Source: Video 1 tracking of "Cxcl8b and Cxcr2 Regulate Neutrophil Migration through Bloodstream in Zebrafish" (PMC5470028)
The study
The authors injure the tail of anaesthetised zebrafish embryos about 56-58 h after fertilisation, by a mild cut (fin only) or a severe cut (including some muscle), and test what the chemokines Cxcl8a and Cxcl8b and the receptor Cxcr2 do in neutrophil movement.

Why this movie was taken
It belongs to a set imaging neutrophils in the circulation after severe damage. Embryos are Tg(BACmpx:GFP)i114 x Tg(fli1a:EGFP)y1, so neutrophils and blood vessels are both green. Single panel, zoom of the caudal hematopoietic tissue region. The red arrowhead is added to point out tracked neutrophils in the vasculature. The printed clock runs from 00:00:00 to 00:05:19, read as about 5 min; 85 frames imply about 3.8 s per frame, although the methods state 10.5 s for such films. Time after injury and scale are not given. Unsure: by file order this is the damaged embryo without Cxcl8 knockdown, but a Cxcl8b morpholino embryo cannot be excluded.

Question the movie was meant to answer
Do neutrophils travel in the tail vessels after severe damage, and if so how many and where?

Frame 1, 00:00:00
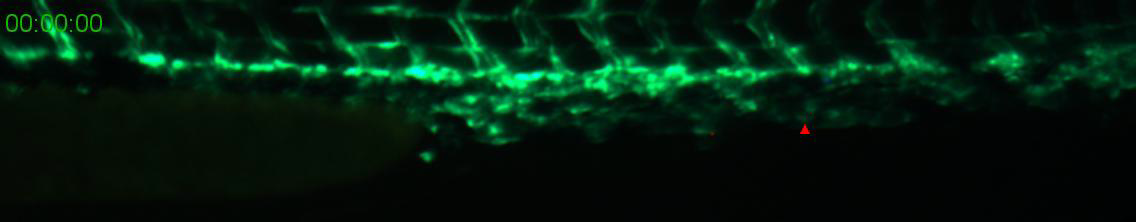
The caudal hematopoietic tissue, a temporary blood-forming niche in the embryonic tail, fills the space just behind the yolk extension. Here endothelial cells form a meshwork of veins beneath the dorsal aorta, and intersegmental vessels rise from the trunk axis between the muscle blocks. At this age, blood normally runs tailward in the aorta and returns headward through the venous plexus, whose slow channels house blood progenitors and maturing neutrophils. Wounding can mobilise these neutrophils. In other zebrafish work, Cxcl8 acting through Cxcr2 helps to release them from the niche and guide them, either by crawling through tissue or by entering the blood. The film asks whether severe damage puts them into the vessels.

For now the niche looks well populated: compact, bright bodies crowd the upper plexus close to the aorta, thinning toward the tail, and one lies apart at the end of the yolk extension. These are probably mpx-expressing neutrophils, but fli1a endothelium carries the same GFP, so brightness and shape alone cannot settle it. The arrowhead marks the dim ventral plexus, probably the venous return path, where no distinct cell stands out yet. Only movement against the fixed vessel walls will separate circulating neutrophils from resident ones.

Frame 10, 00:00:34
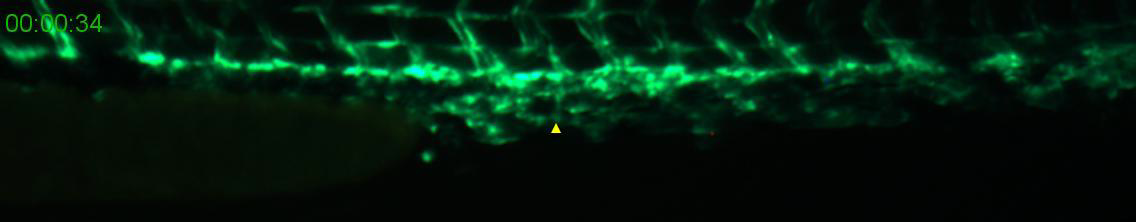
A neutrophil is probably being carried by venous blood, away from the tail and toward the heart. The first tracked cell is marked in the ventral plexus, then successively headward, rounding the end of the yolk extension and lying above it by 22 s. That route supports the venous return proposed earlier. Its pace is uneven: under half a muscle segment in the first 4 s, then about one and a half and about three segments in the next two steps, far faster than neutrophils crawl in other zebrafish work. It slows again at the turn, perhaps in a narrower channel or by brushing the wall. The cell is faint, but the vessel brightens briefly just above most marks, so the route does not rest on the arrowheads alone. The whole field changes abruptly between 19 and 22 s, so time is probably missing there.

A second cell brightens the plexus further tailward by 22 s, is marked there at 26 s and covers more than two segments headward by 34 s. Near that position a faint strand now crosses ventrally; it may be a stretched cell in a cross-channel.

The bright niche cells mostly stay put, but a body on the dorsal side of the aorta's bright band works its way up to the small vessel above it, too slowly for flow, so it is probably a crawling leukocyte.

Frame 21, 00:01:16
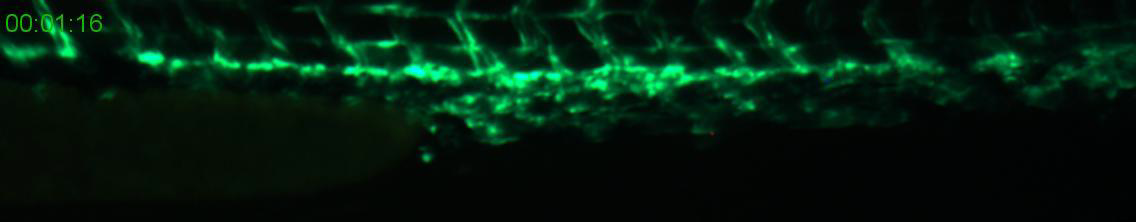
The second tracked neutrophil arrives with the flow, nearly stops in the plexus, and is then swept off again. From 34 to 53 s it edges headward by less than one muscle segment, visible at first as a compact body just above its marks. It then covers about three segments by 60 s, marked partway at 57 s, and is nearly one segment further headward above the yolk extension at 64 s. A fast, slow, fast sequence suits rolling or brief adhesion to the endothelium, or squeezing through a narrow channel before it reaches the main vein. During the fast part no cell can be resolved, so that stretch rests on the authors' arrowheads. Like the first, it heads toward the heart, not directly to the wound.

Meanwhile the strand in the cross-channel shortens, and by about 53 s a thicker, compact body sits at its upper end, staying there to 76 s. This favours a stretched cell drawing itself in, probably a neutrophil, over a fixed vessel wall.

Dorsal to the aorta, the body that had climbed to the small vessel there sends a process further dorsally between two intersegmental vessels, as a crawling leukocyte would. The niche cells largely hold position, and no cell is marked from 68 to 76 s.

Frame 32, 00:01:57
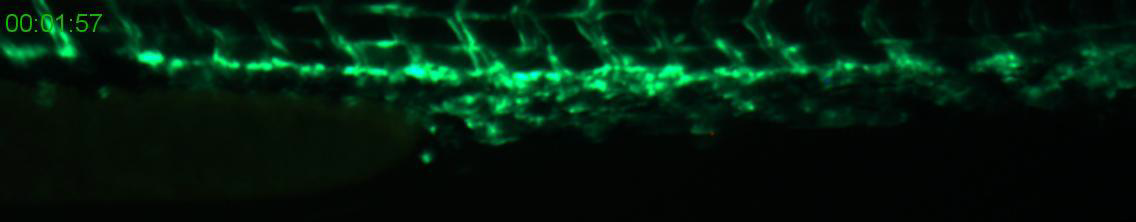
The venous route is quiet but not empty. No neutrophil is marked from 76 to 117 s, yet at 98 to 102 s a faint body brightens beside the end of the yolk extension, on the route both tracked cells took, and is gone in the next frame. It is probably an unmarked cell passing in the blood, so traffic looks sporadic rather than absent. Most bright niche cells keep their places.

Dorsal to the aorta, the climbing body separates from the small vessel and becomes a free oval between two intersegmental vessels. It is probably a leukocyte crawling dorsally through tissue, outside the flow.

Two cells along the dorsal edge of the yolk extension also reshape. One starts elongated, draws in to a compact body by about 98 s and is rounded or upright by 110 to 117 s, with little net displacement. Its dimmer neighbour broadens and extends over the yolk side, drifting slightly tailward. Such reshaping over tens of seconds suggests remodelling of the actin cortex, as in crawling or probing leukocytes, rather than carriage by flow. They are probably neutrophils in tissue or adhering to a vessel wall, but the shared GFP leaves another fli1a-expressing cell possible, and a change of focus could contribute to the dim cell's spread.

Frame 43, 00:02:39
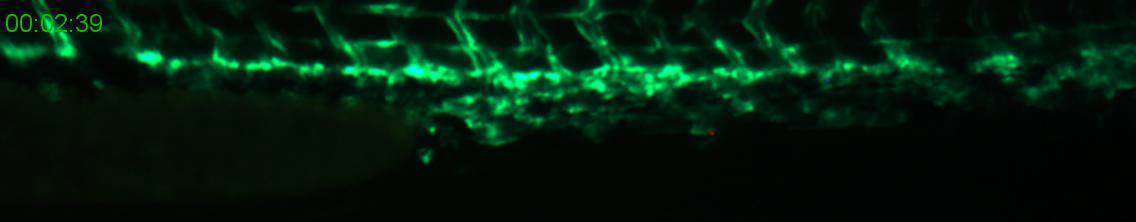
The niche still holds its neutrophils, and neither a mark nor a passing bright body appears along the venous route from 117 to 159 s, which supports intermittent rather than mass entry into the blood. The bright cells beneath the aorta keep their shapes and neighbours, as expected for cells retained by adhesion or by chemokine signals such as Cxcl12 acting through Cxcr4 in other zebrafish work [PMC6684839], though some may be endothelium.

Outside that cluster, crawling continues. Dorsal to the aorta, the free oval cell stretches dorsally between about 133 and 152 s and by 155 s its body lies about a fifth of a muscle segment further on, with a short tail behind. Leading extension followed by advance of the body fits a leukocyte migrating through tissue. The isolated cell at the end of the yolk extension stays rounded until 152 s and then shows short processes toward the plexus. Both cells, and the rest of the field, jump together between 152 and 155 s, so time is probably missing there and these last changes were slower than they look. Both could be neutrophils polarising, but the shared GFP leaves this open.

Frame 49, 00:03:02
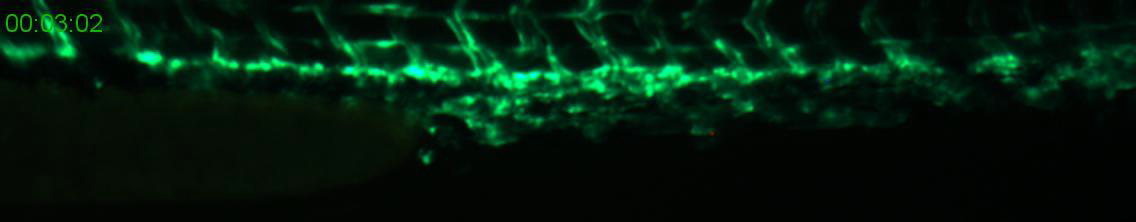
Blood brings another cell into the tail plexus, unmarked by the authors, and it seems to be caught there. A faint streak appears near the tailward end of the plexus at 163 s, lies almost one muscle segment further headward at 166 s, then slows over the next two frames and is nearly stationary by 174 s as a compact bright body that remains to 182 s. Fast arrival followed by deceleration and arrest fits a neutrophil, or another GFP-positive blood cell, rolling on and then adhering to venous endothelium. A second small body lingers beside the end of the yolk extension from 166 to 174 s, creeping headward, and is gone by 178 s. The route is therefore in use between the authors' marks.

At the dorsal edge of the yolk extension, the dim, broad cell fades almost in place until it is barely visible, while nearby vessels stay equally sharp. It has probably moved deeper or sideways out of the focal plane, which weakens the reading of its broadening as active spreading. Its compact neighbour rounds up without travelling.

Dorsal to the aorta, the crawling cell's signal moves from its trailing body into a new dorsal end, as in a leukocyte transferring its contents forward.

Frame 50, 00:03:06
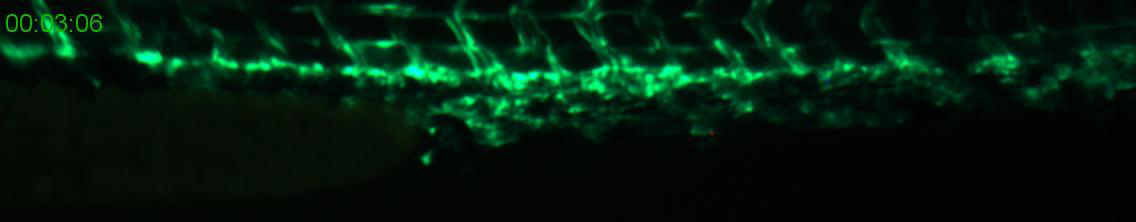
Several slow cells change more in this one step than crawling would allow in 4 s, so the recording has probably skipped some time, perhaps tens of seconds, and the step cannot be used to measure speed. The whole field, including fixed vessels, changes about as much as it does over ten frames elsewhere in the film.

Within that gap the leukocyte dorsal to the aorta has gathered its two-part body into one compact bar lying along the body axis, suggesting that its rear has been pulled in. The cell at the end of the yolk extension has replaced two short processes with a single one toward the plexus, which fits a cell choosing one leading edge, while its rounded body stays in place. The body that arrested in the tail plexus lies slightly further headward, still far slower than flow, so it probably adheres and creeps along the wall.

The bright cells beneath the aorta keep their places, so they are still held by adhesion or confinement. Cells that passed in the blood during the skipped time could not have been seen.

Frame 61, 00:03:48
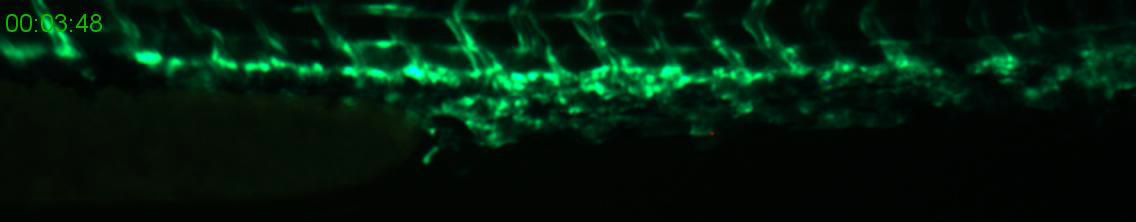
The compact cell above the yolk extension now crawls, which favours a migrating leukocyte, probably a neutrophil, over the rotation considered earlier. Between about 201 and 212 s it sends a thin process dorsally and headward while its bright body stays behind. By 220 s most of its signal has moved into the front, leaving a tapered rear that has shortened by 228 s. Extension, forward transfer and retraction in that order suggest actin pushing the front and actomyosin contraction pulling in the rear. It advances about a quarter of a muscle segment, far slower than the blood-borne cells, and heads away from the wounded end, so it may be patrolling. The transfer falls where the film skips some time, between 216 and 220 s, so its speed is uncertain.

The isolated cell at the tip of the yolk extension stretches from a rounded body into a thin rod reaching toward the plexus, about one and a half times longer, while its ventral end stays anchored, so it is extending rather than travelling.

The body that arrested in the tail plexus brightens and creeps a little further headward, as an adherent cell would. Most niche cells hold their places and no transit is marked, so most of the visible motility lies outside the flow.

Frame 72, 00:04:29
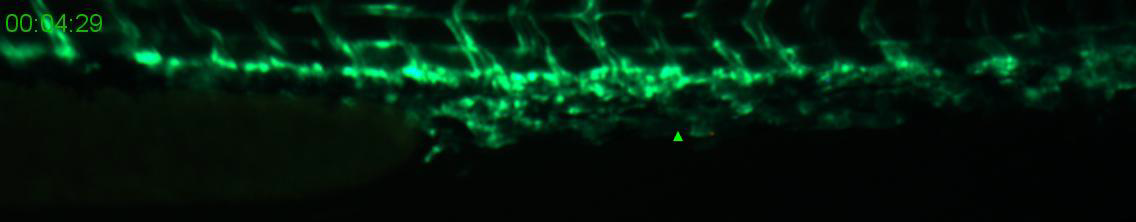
Venous blood is carrying a third tracked neutrophil headward. The authors mark it far along the ventral plexus at 266 s and about two and a half muscle segments nearer the heart at 269 s, so it crosses that distance in under 4 s and must be flowing. This is the first marked cell for almost three and a half minutes. The faint body just tailward of the second mark stays fixed and is probably vessel wall or a resident cell.

An unmarked body also moves headward just beneath the aorta from 228 s, covering a third of a segment in its first 4 s and then slowing, for under one segment in total by 250 s. It is probably a cell rolling or creeping along a venous wall. At the tailward end of the bright upper cluster, a small body grows longer and hangs further into the plexus while staying attached.

The isolated cell at the yolk extension tip moves most of its signal from the ventral end into the end facing the plexus by 250 s, though its thin rear stays anchored, so it is starting to advance. The cell above the yolk extension moves a little further dorsally and becomes dimmer and branched, so its crawl has not clearly stopped.

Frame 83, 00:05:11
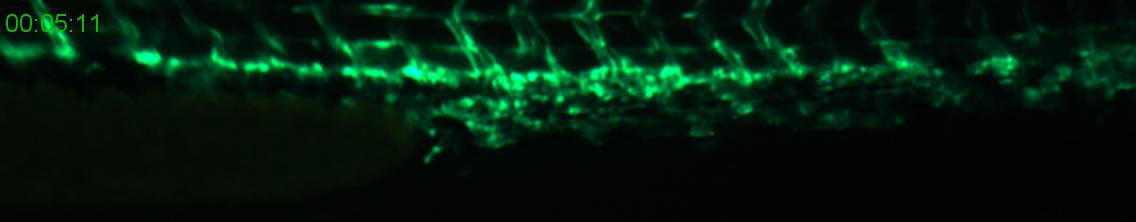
A cell probably leaves the niche for the venous flow. The small body that had been hanging from the tailward end of the bright upper cluster disappears from there at 277 s, while a bright streak appears just headward of it. The bright body then lies further headward at 281 and 285 s, about two thirds of a muscle segment from the start. Lengthening, sudden loss of attachment and movement with the venous stream fit a neutrophil detaching into a vessel, although the shared GFP leaves its identity open.

The third tracked neutrophil continues headward: marks at 273, 281 and 288 s trace one route from the ventral plexus to the end of the yolk extension, nearly four segments in 19 s. It slows after its fast first step, so it may have touched the endothelium. The marked passages therefore number three.

The cell above the yolk extension stretches tailward up to 285 s and is still changing shape; the cell at the yolk extension tip keeps its signal in the end facing the plexus.

From 288 s the film repeats its images from 254 s onward under a running clock, so the mark at 288 s cannot be checked and the stillness after it says nothing about traffic or about the crawling cells.

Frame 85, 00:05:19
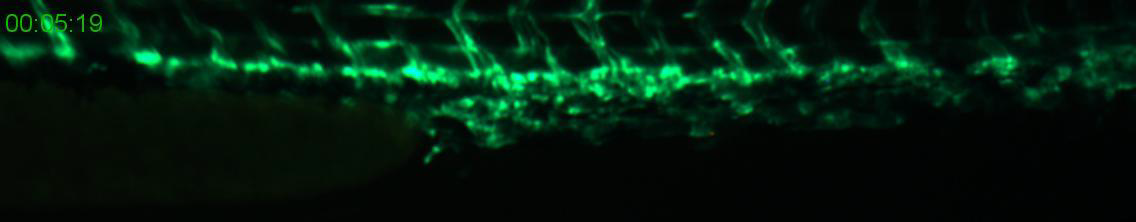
These last 8 s show nothing new about the system, because their images repeat those of 281 to 285 s. The paused look of the cells is therefore not evidence of adhesion, and the usable record ends at 285 s.

Over that record, neutrophils probably do travel in the tail veins after severe damage: three marked passages, all headward, with several fainter unmarked bodies moving the same way between them. One of those was carried in and arrested in the tail plexus, and another probably detached from the upper niche cluster, so the traffic includes capture and perhaps release as well as passage. Skipped time in the film means the count is a minimum and rates are uncertain. If the true interval were 10.5 s per frame, as the methods state, speeds would fall nearly threefold, but the fastest steps would still exceed crawling. Whether wounding or Cxcl8 raised this traffic cannot be judged without an uninjured or knockdown comparison, and the shared GFP may hide further cells.

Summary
The caudal hematopoietic tissue holds maturing neutrophils in a venous meshwork beneath the aorta, where blood drains headward. Crawling or adherent leukocytes stay in the tissue or on vessel walls, and cells that enter the flow are carried away within seconds.

Most bright niche bodies, probably neutrophils although fli1a endothelium shares the GFP, kept their places. A first marked cell travelled headward from the ventral plexus to above the yolk extension by 0:22. A second arrived quickly from 0:26 to 0:34, edged forward to 0:53, then moved about three muscle segments by 1:00. A third was marked from 4:26 to 4:48 along the same route. Between the marks, fainter bodies also moved on the venous side. At 2:43–2:54 one was carried into the tail plexus and stopped there, and at 4:37 one probably came off the upper niche cluster and moved headward.

Outside the flow, a cell climbed dorsally from the aorta's bright band between 0:00 and 3:06. A compact cell above the yolk extension crawled about a quarter of a segment by 3:48 and was still changing shape at 4:45. A cell at the yolk extension tip stretched and moved its contents into the end facing the plexus.

The film skips time at 0:22, 2:35, 3:06, 3:40 and 4:14, and from 4:48 its images repeat those from 4:14, so the record really ends at 4:45.

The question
The movie answers this partly. Neutrophils probably do travel in the tail veins after severe damage: there were three marked passages, all headward, through the ventral plexus, and the first two continued above the yolk extension. The evidence is the arrowhead series at 0:00–0:22, 0:26–1:04 and 4:26–4:48, supported at several marks by brief brightening of the vessel just above them. The mark at 4:48 lies on a repeated image.

The count is a minimum, because unmarked bodies moved at about 1:42, 2:43–2:54, 3:48–4:10 and 4:37–4:45, and skipped time could hide others. Their identity rests on shared GFP. Without an uninjured embryo or a confirmed Cxcl8b status, the cause of this traffic remains open.

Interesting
1. Cells changed between flow and near-standstill. The second tracked cell slowed for about 20 s before being swept on, and an unmarked cell stopped in the tail plexus at about 2:54 and then crept headward. This could be rolling and adhesion, or a narrow channel. Confidence is moderate for the motion and low for the mechanism. Fast imaging with separately coloured neutrophils and endothelium, with selectin or integrin blockade, would distinguish these.

2. A body at the tailward end of the upper niche cluster lengthened into the plexus, then vanished at 4:37 as a bright body moved headward from beside it. It may be a neutrophil released from the niche. Loss of the body is fairly certain; that the moving body is the same cell is probable, and its identity is open. Confocal imaging at one frame per second with photoconverted niche neutrophils, with and without Cxcr2 inhibition, would test it.

3. The marked cells travelled toward the heart, while crawling leukocytes moved dorsally or along the yolk extension rather than plainly toward the wound. Blood-borne neutrophils may therefore recirculate before reaching the wound. This is speculative. Counting labelled niche cells in the blood and wound, in injured and uninjured embryos, would test it.

